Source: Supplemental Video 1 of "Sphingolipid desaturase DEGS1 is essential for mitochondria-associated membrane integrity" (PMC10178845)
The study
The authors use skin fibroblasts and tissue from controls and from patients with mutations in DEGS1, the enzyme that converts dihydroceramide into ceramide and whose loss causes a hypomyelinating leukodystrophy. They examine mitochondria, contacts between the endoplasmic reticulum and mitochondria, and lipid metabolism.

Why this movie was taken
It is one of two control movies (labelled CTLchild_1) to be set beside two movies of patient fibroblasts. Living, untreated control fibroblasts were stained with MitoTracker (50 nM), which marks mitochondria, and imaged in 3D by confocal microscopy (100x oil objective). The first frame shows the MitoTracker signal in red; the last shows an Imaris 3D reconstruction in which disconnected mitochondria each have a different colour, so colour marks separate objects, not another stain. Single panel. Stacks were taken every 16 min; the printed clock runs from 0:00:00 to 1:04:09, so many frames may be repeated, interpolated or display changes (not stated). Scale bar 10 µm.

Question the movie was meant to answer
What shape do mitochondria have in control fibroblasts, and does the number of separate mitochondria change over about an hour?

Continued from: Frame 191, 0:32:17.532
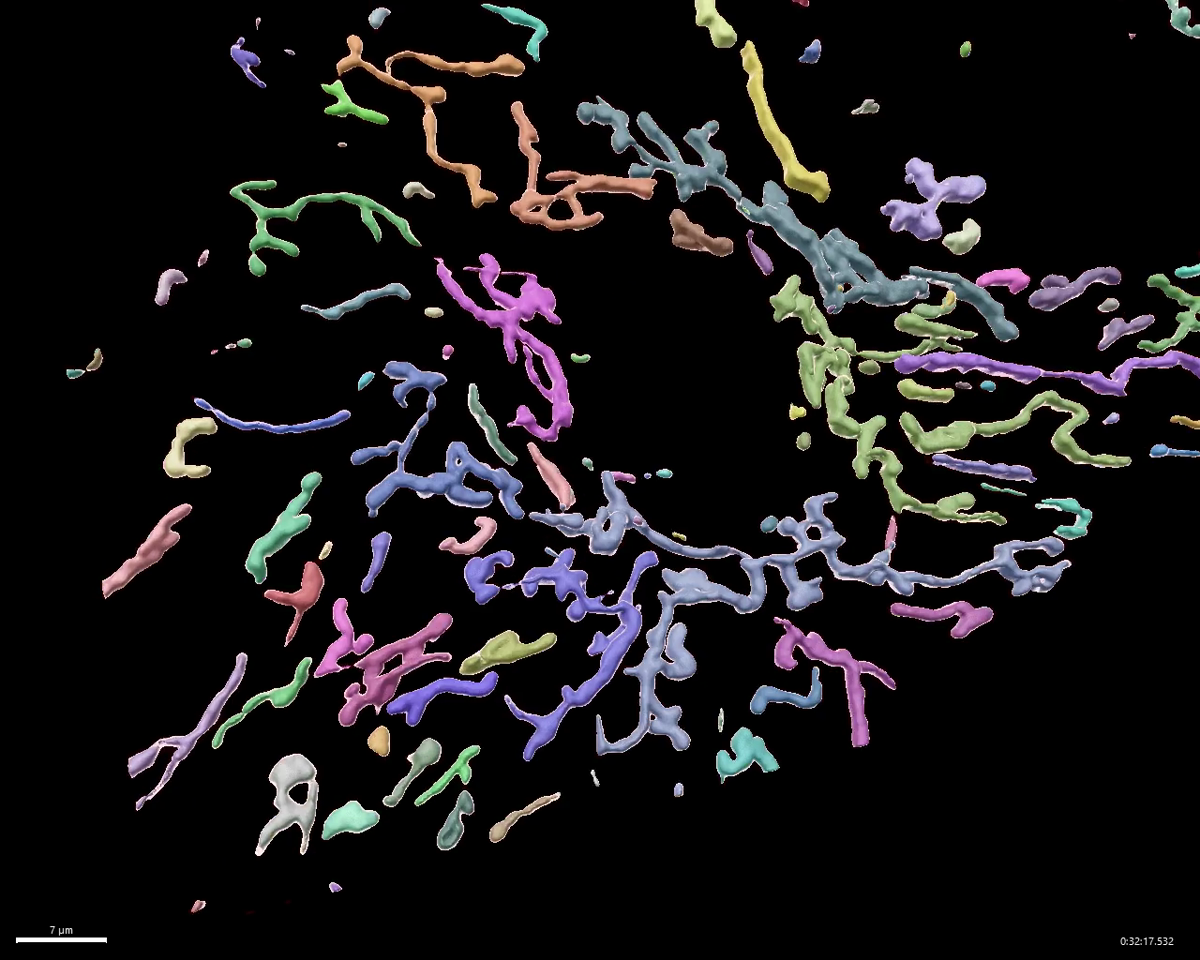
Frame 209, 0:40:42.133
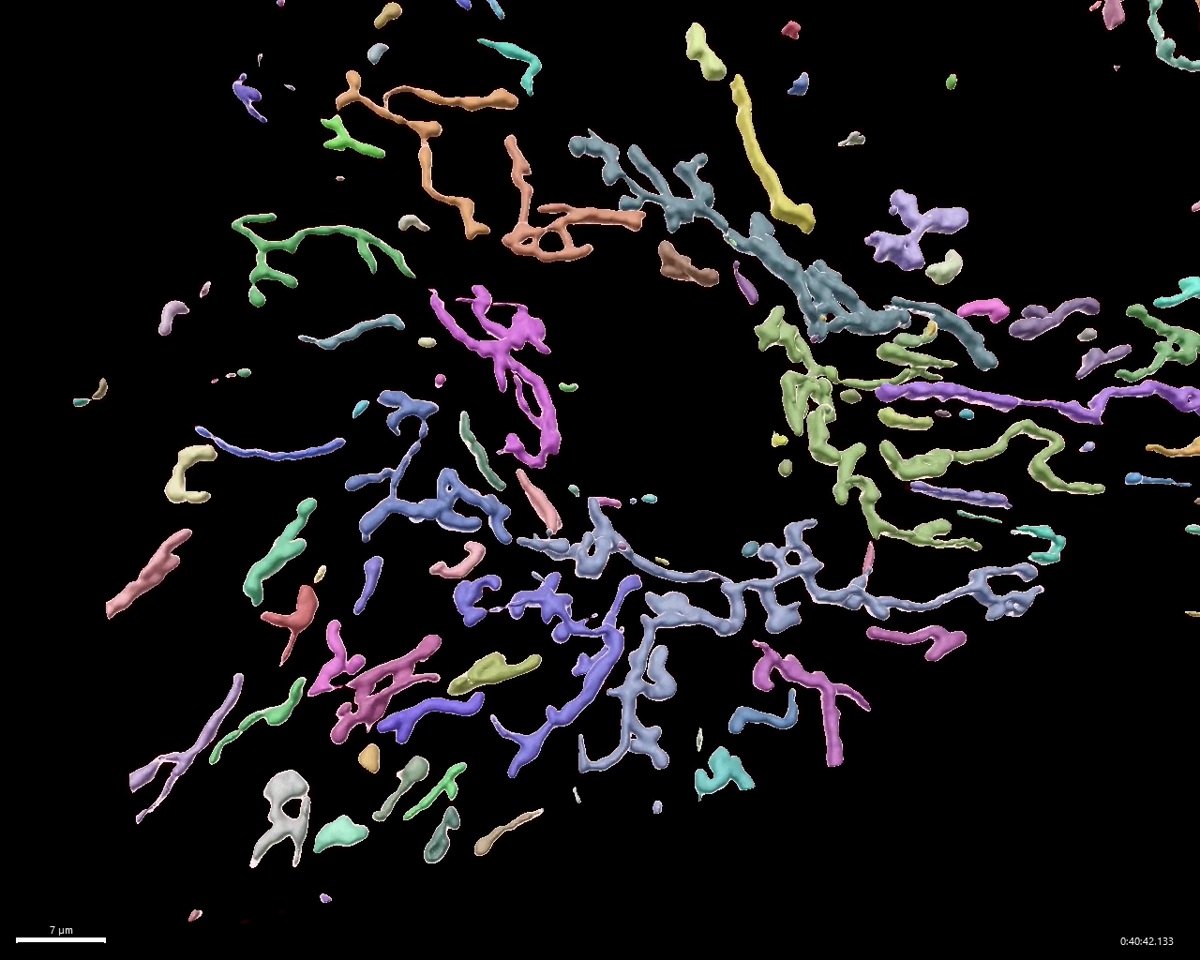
The mitochondria show no remodelling over these eight and a half clock minutes: the looped network, the long thin tubule of the lower network and even the smallest dots keep their shapes, gaps and neighbours while the view turns slightly. This is almost certainly the third stack being held until the next, due near 48 min, so it adds nothing about fusion or fission rates.

Two sites are worth checking then. A short spindle-shaped rod touches or nearly touches the lower network, and its other tip lies only about half a micrometre, in projection, from an arm of the branched network on the side of the nucleus facing the cell's extension. It therefore almost fills the 2–3 µm between two of the largest networks. Fusion at both ends would join them, yet lower the count by at most two. Toward the margin, one mitochondrion forms a ring with two legs. In other cells, such rings can arise when a tubule fuses with itself, sometimes under stress, but touching branches could look the same. Opening the ring with one cut would not change the count.

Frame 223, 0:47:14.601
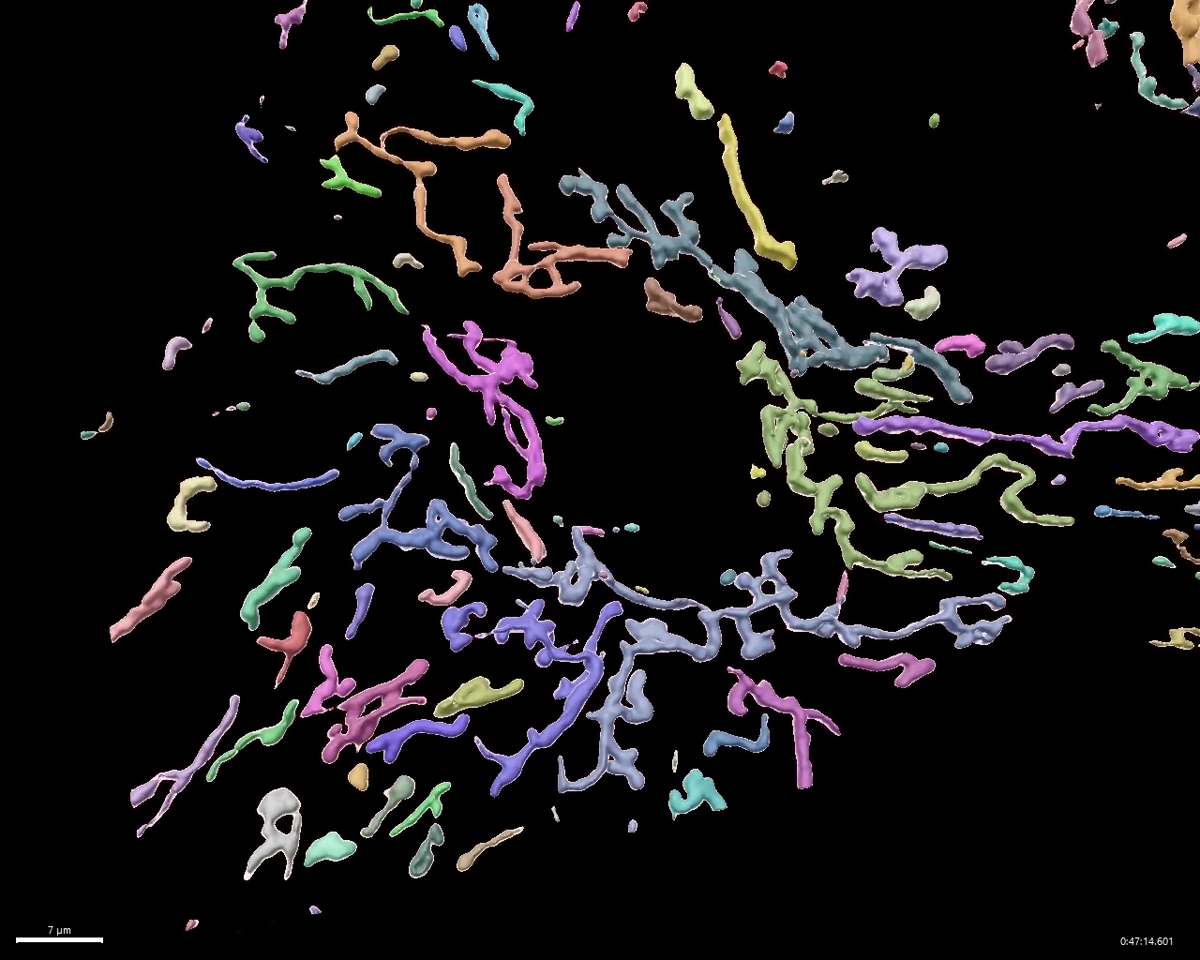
The mitochondria show no remodelling over these six and a half clock minutes: the ring with two legs, the spindle-shaped rod against the lower network and the specks over the nuclear space all keep their shapes and gaps. The third stack is evidently still being held, with the fourth due at about 48:07. Mitochondria that appear around the edges were brought in by the turning, slightly wider view, so they are not newly formed.

The cell's extension offers one more site to check. A long tubule there runs straight and then folds into a sharp S, while close neighbours lie nearly straight along the same axis. Motors pulling a tubule along microtubules tend to straighten it, so the fold may mark slack, a buckled or crossing track, or anchorage to the endoplasmic reticulum. If it straightens in the next stack, that would indicate a change in the forces on it, with no change in mitochondrial number.

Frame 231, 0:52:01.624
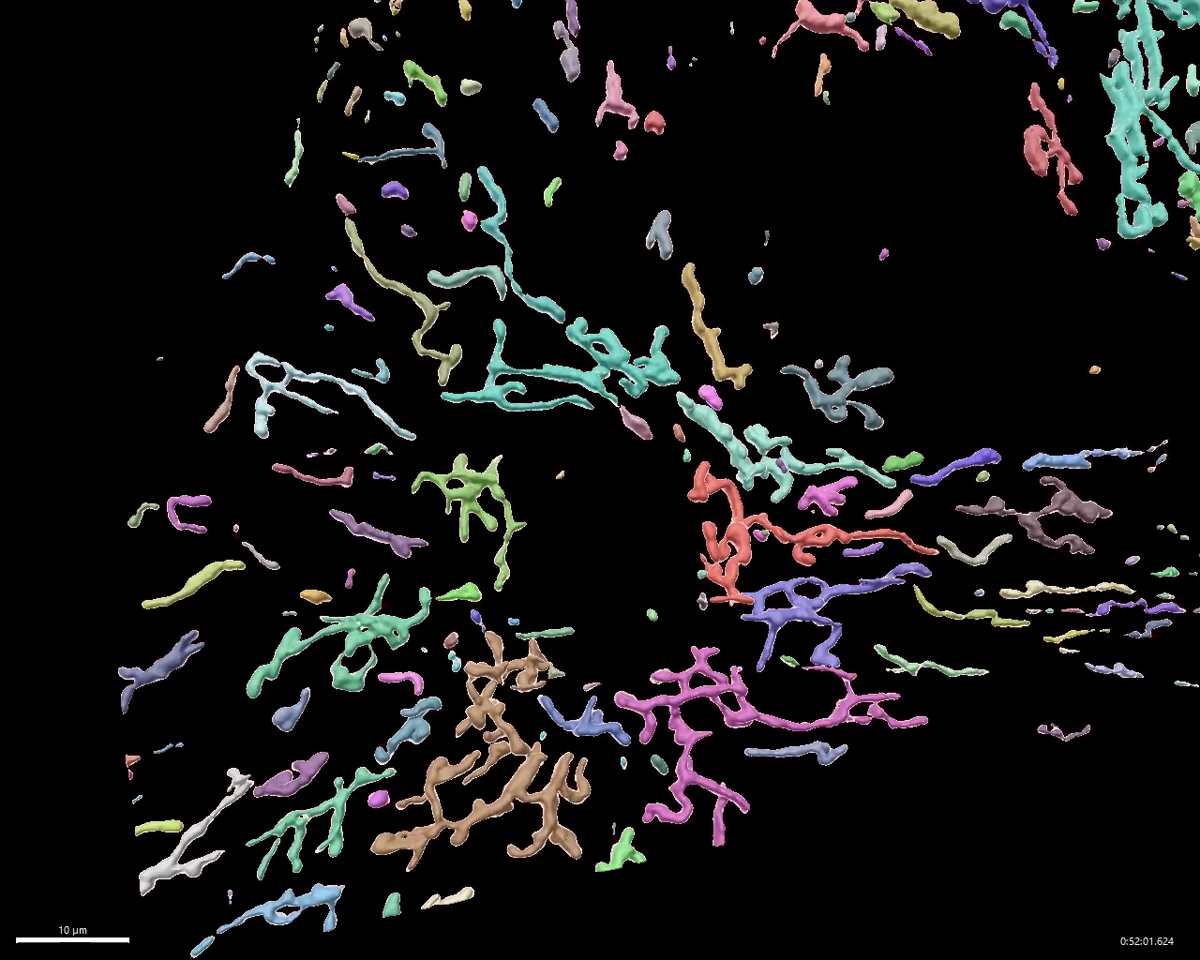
The network has remodelled a third time, in what is evidently the fourth stack, which the clock places at about 48:12, so this is again about 16 min of net change. The lower perinuclear network is now two: its inner part appears joined to a neighbour below it, while its outer part has gained a descending branch where a separate mitochondrion lay. Along the arch above the nuclear space, the network has parted near its thin middle. The half nearer the extension stands alone, while the other half now appears rejoined to the looped piece that had separated from the arch one stack earlier. This partner exchange suggests fission and fusion working together, although lost thin links and false merging remain possible.

On the side of the nucleus facing the extension, one long network is replaced by two nearly touching ones. The anticipated link to the lower network did not form, and the S-fold cannot be traced. Toward the margin, an elongated mitochondrion with a small hole may be the former ring. Tubules still predominate, with no sign of wholesale fragmentation; mitochondria entering at the edges reflect the wider view.

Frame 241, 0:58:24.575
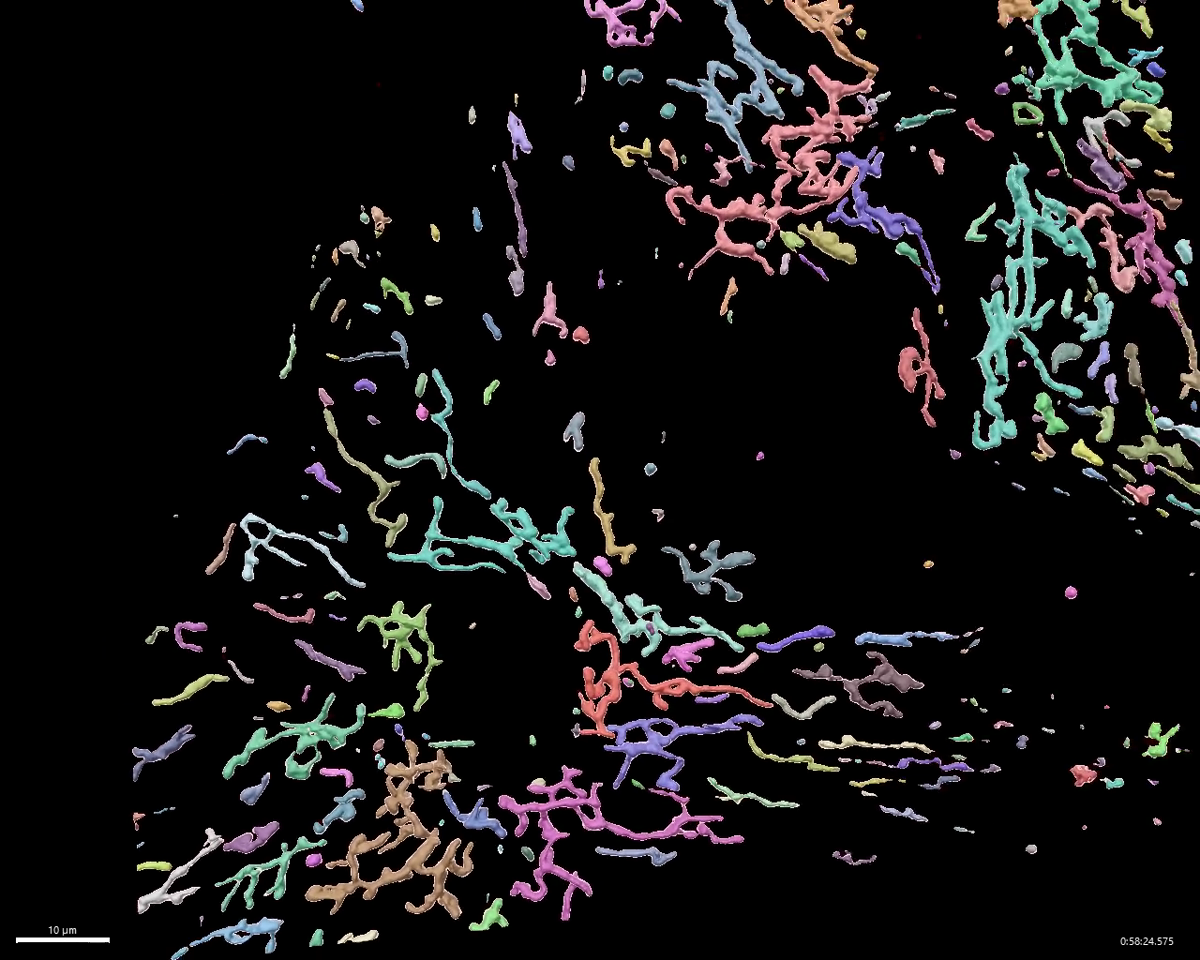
The mitochondria show no remodelling over these six and a half clock minutes: the two halves of the former lower network, the rejoined arch and the specks over the nuclear space keep their shapes and gaps. The fourth stack is evidently still held, with the final one due near 1:04, so fusion and fission rates remain untested here. The mitochondria that appear were brought in by the widening view.

They do extend the comparison to the upper cells. After about 48 min, these cells still hold large branched networks, some roughly 25–30 µm long, in their crowded regions, while short rods and dots dominate their sparser margins. The crowded-to-sparse gradient therefore persists across the population, and the absence of wholesale fragmentation is not peculiar to the lower cell. Because the upper cells were mostly out of view through the earlier switches, their individual networks cannot be matched to the start, and false merging in the dense hubs still limits any count.

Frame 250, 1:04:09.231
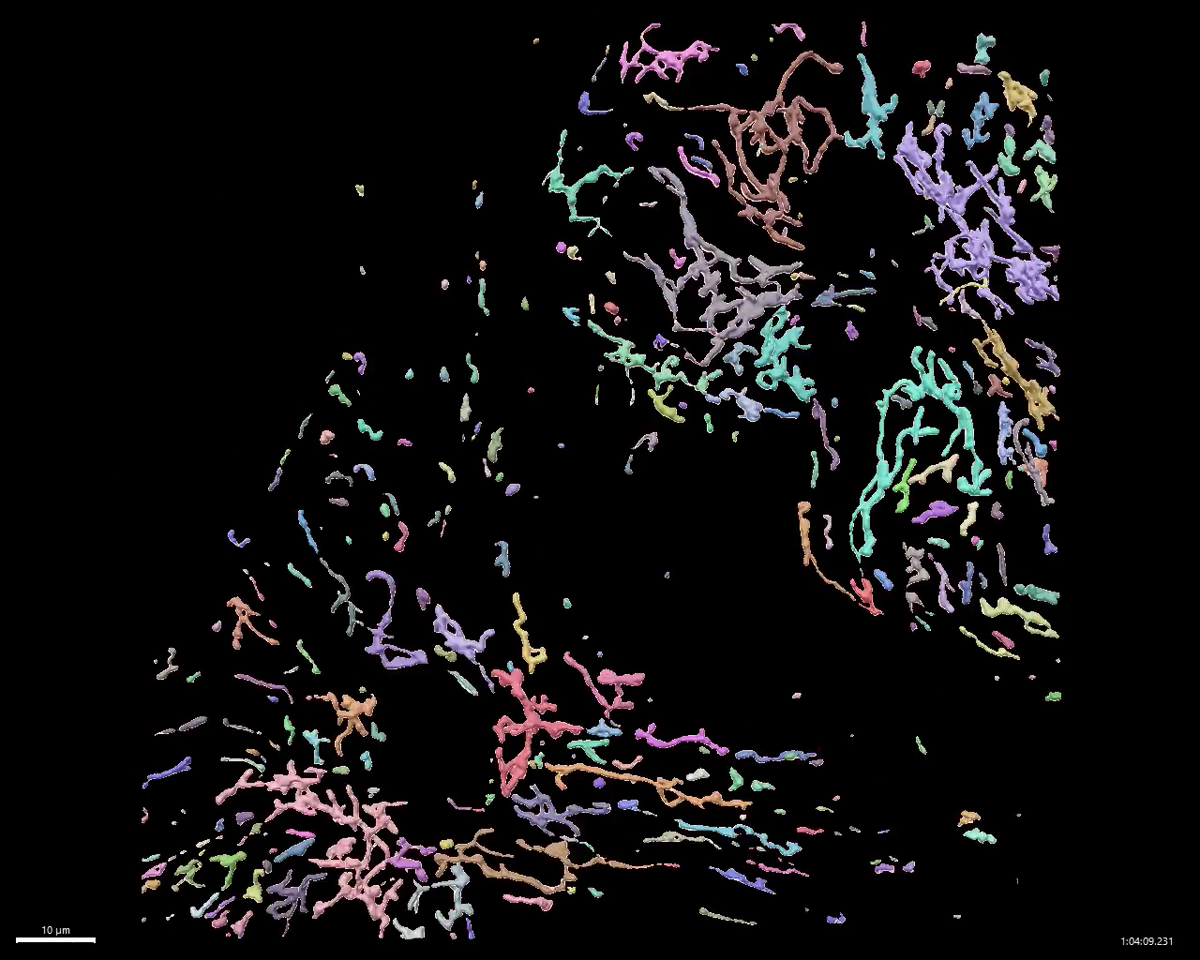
The network has remodelled a fourth time, in what is evidently the fifth and final stack, again showing about 16 min of net change. In the lower cell, the rejoined arch above the nuclear space has broken into several pieces, including a hooked tubule. On the side facing away from the extension, two branched networks now appear joined into one, roughly 25 µm across. Beside the extension, partners were exchanged: the perinuclear network has apparently gained the inner end of the arch's remnant, while its long outward arm is no longer attached. The upper cells, at last visible across a switch, behave similarly. The large network with long parallel tubules has opened into an arch, with rods now lying separately beneath it, and the dense hub has regrouped, part of it joined to a neighbour and part split off. DRP1-driven fission and mitofusin/OPA1-driven fusion could produce this exchange, though lost thin links and false merging could contribute.

Short pieces have increased beyond the lower nucleus, on the side away from the extension, from about 32 to 45, and across the field separate objects are about a tenth more numerous. The rendered mitochondria also cover about a tenth less area, so fading dye may have cut some thin links. These control fibroblasts retain large tubular networks near their nuclei, without wholesale fragmentation.

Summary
These control fibroblasts maintain mitochondria as branched networks around their nuclei, long tubules along the cell's extension, and short rods and dots toward thin margins. In other cells, mitofusins and OPA1 fuse mitochondria while DRP1 divides them where the endoplasmic reticulum wraps them; none of these molecules is visible here. MitoTracker shows the starting form at 0:00, and the reconstruction then separates the mitochondria into objects.

Net remodelling appeared only at four stack changes: by 16:24, 32:17, 48:12 and 1:04:09. In the lower cell, a network of roughly 60–70 µm arching over the nuclear space lost its outer end, then a looped piece, partly rejoined that piece by 48:12, and was in several pieces at the end. Meanwhile, networks around the rest of the nucleus gained and lost partners, and at the last change two on the side away from the extension became one. Stillness between changes reflects held stacks, so rates remain unknown. Fission and fusion are plausible, though dim links and touching tubules also alter apparent connections.

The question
The movie answers the shape question fairly clearly and the number question only partly. In control fibroblasts, mitochondria are mainly elongated and often branched, with many short pieces as well, at both 0:00 and 1:04:09.

The number of separate objects rises modestly. Counted by object colour in the full field, it goes from about 200 at 0:00 to 207 in the fourth stack and 227 at the end; simple outlines go from about 240 to 270 to 290. The five largest objects hold about 54% of the projected area at first and 35% at the end, so big networks have become smaller. But the rendered area also falls by about 23% and the typical tubule thickness from 0.9 to 0.7 µm, as fading dye and a surface threshold would produce. Light exposure during live imaging can itself alter mitochondrial dynamics (PMC11853634). The rise cannot therefore be credited to fission alone. The second control movie shows the same pairing, with more outlines and less area. There is no wholesale fragmentation here. This movie contains no patient cells, so it does not test DEGS1's effect.

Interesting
First, connectivity falls from nucleus to margin at both 0:00 and 1:04:09. Crowding may favour fusion near the nucleus, or fission may be favoured peripherally. I am confident of the pattern, not the cause, since crowding also merges surfaces. Photoactivating a matrix-targeted GFP in each region would test true continuity.

Second, the lower cell's arch broke up at the last stack change while two networks on the side of the nucleus away from the extension joined into one about 25 µm across. Connectivity may be redistributed within one cell, which a total count would miss. I am moderately sure; uniform dye loss alone would not explain the gain. Imaging every few seconds with labelled DRP1 and endoplasmic reticulum would test local regulation.

Third, the distal cluster beyond the cell's extension at 0:00 is only a few scattered small pieces in the fourth and fifth stacks. It may have divided, moved with its process, or fallen partly below threshold as its dim signal faded; my confidence in any cause is low. Raw final stacks, a membrane marker and microtubule disruption could distinguish these.

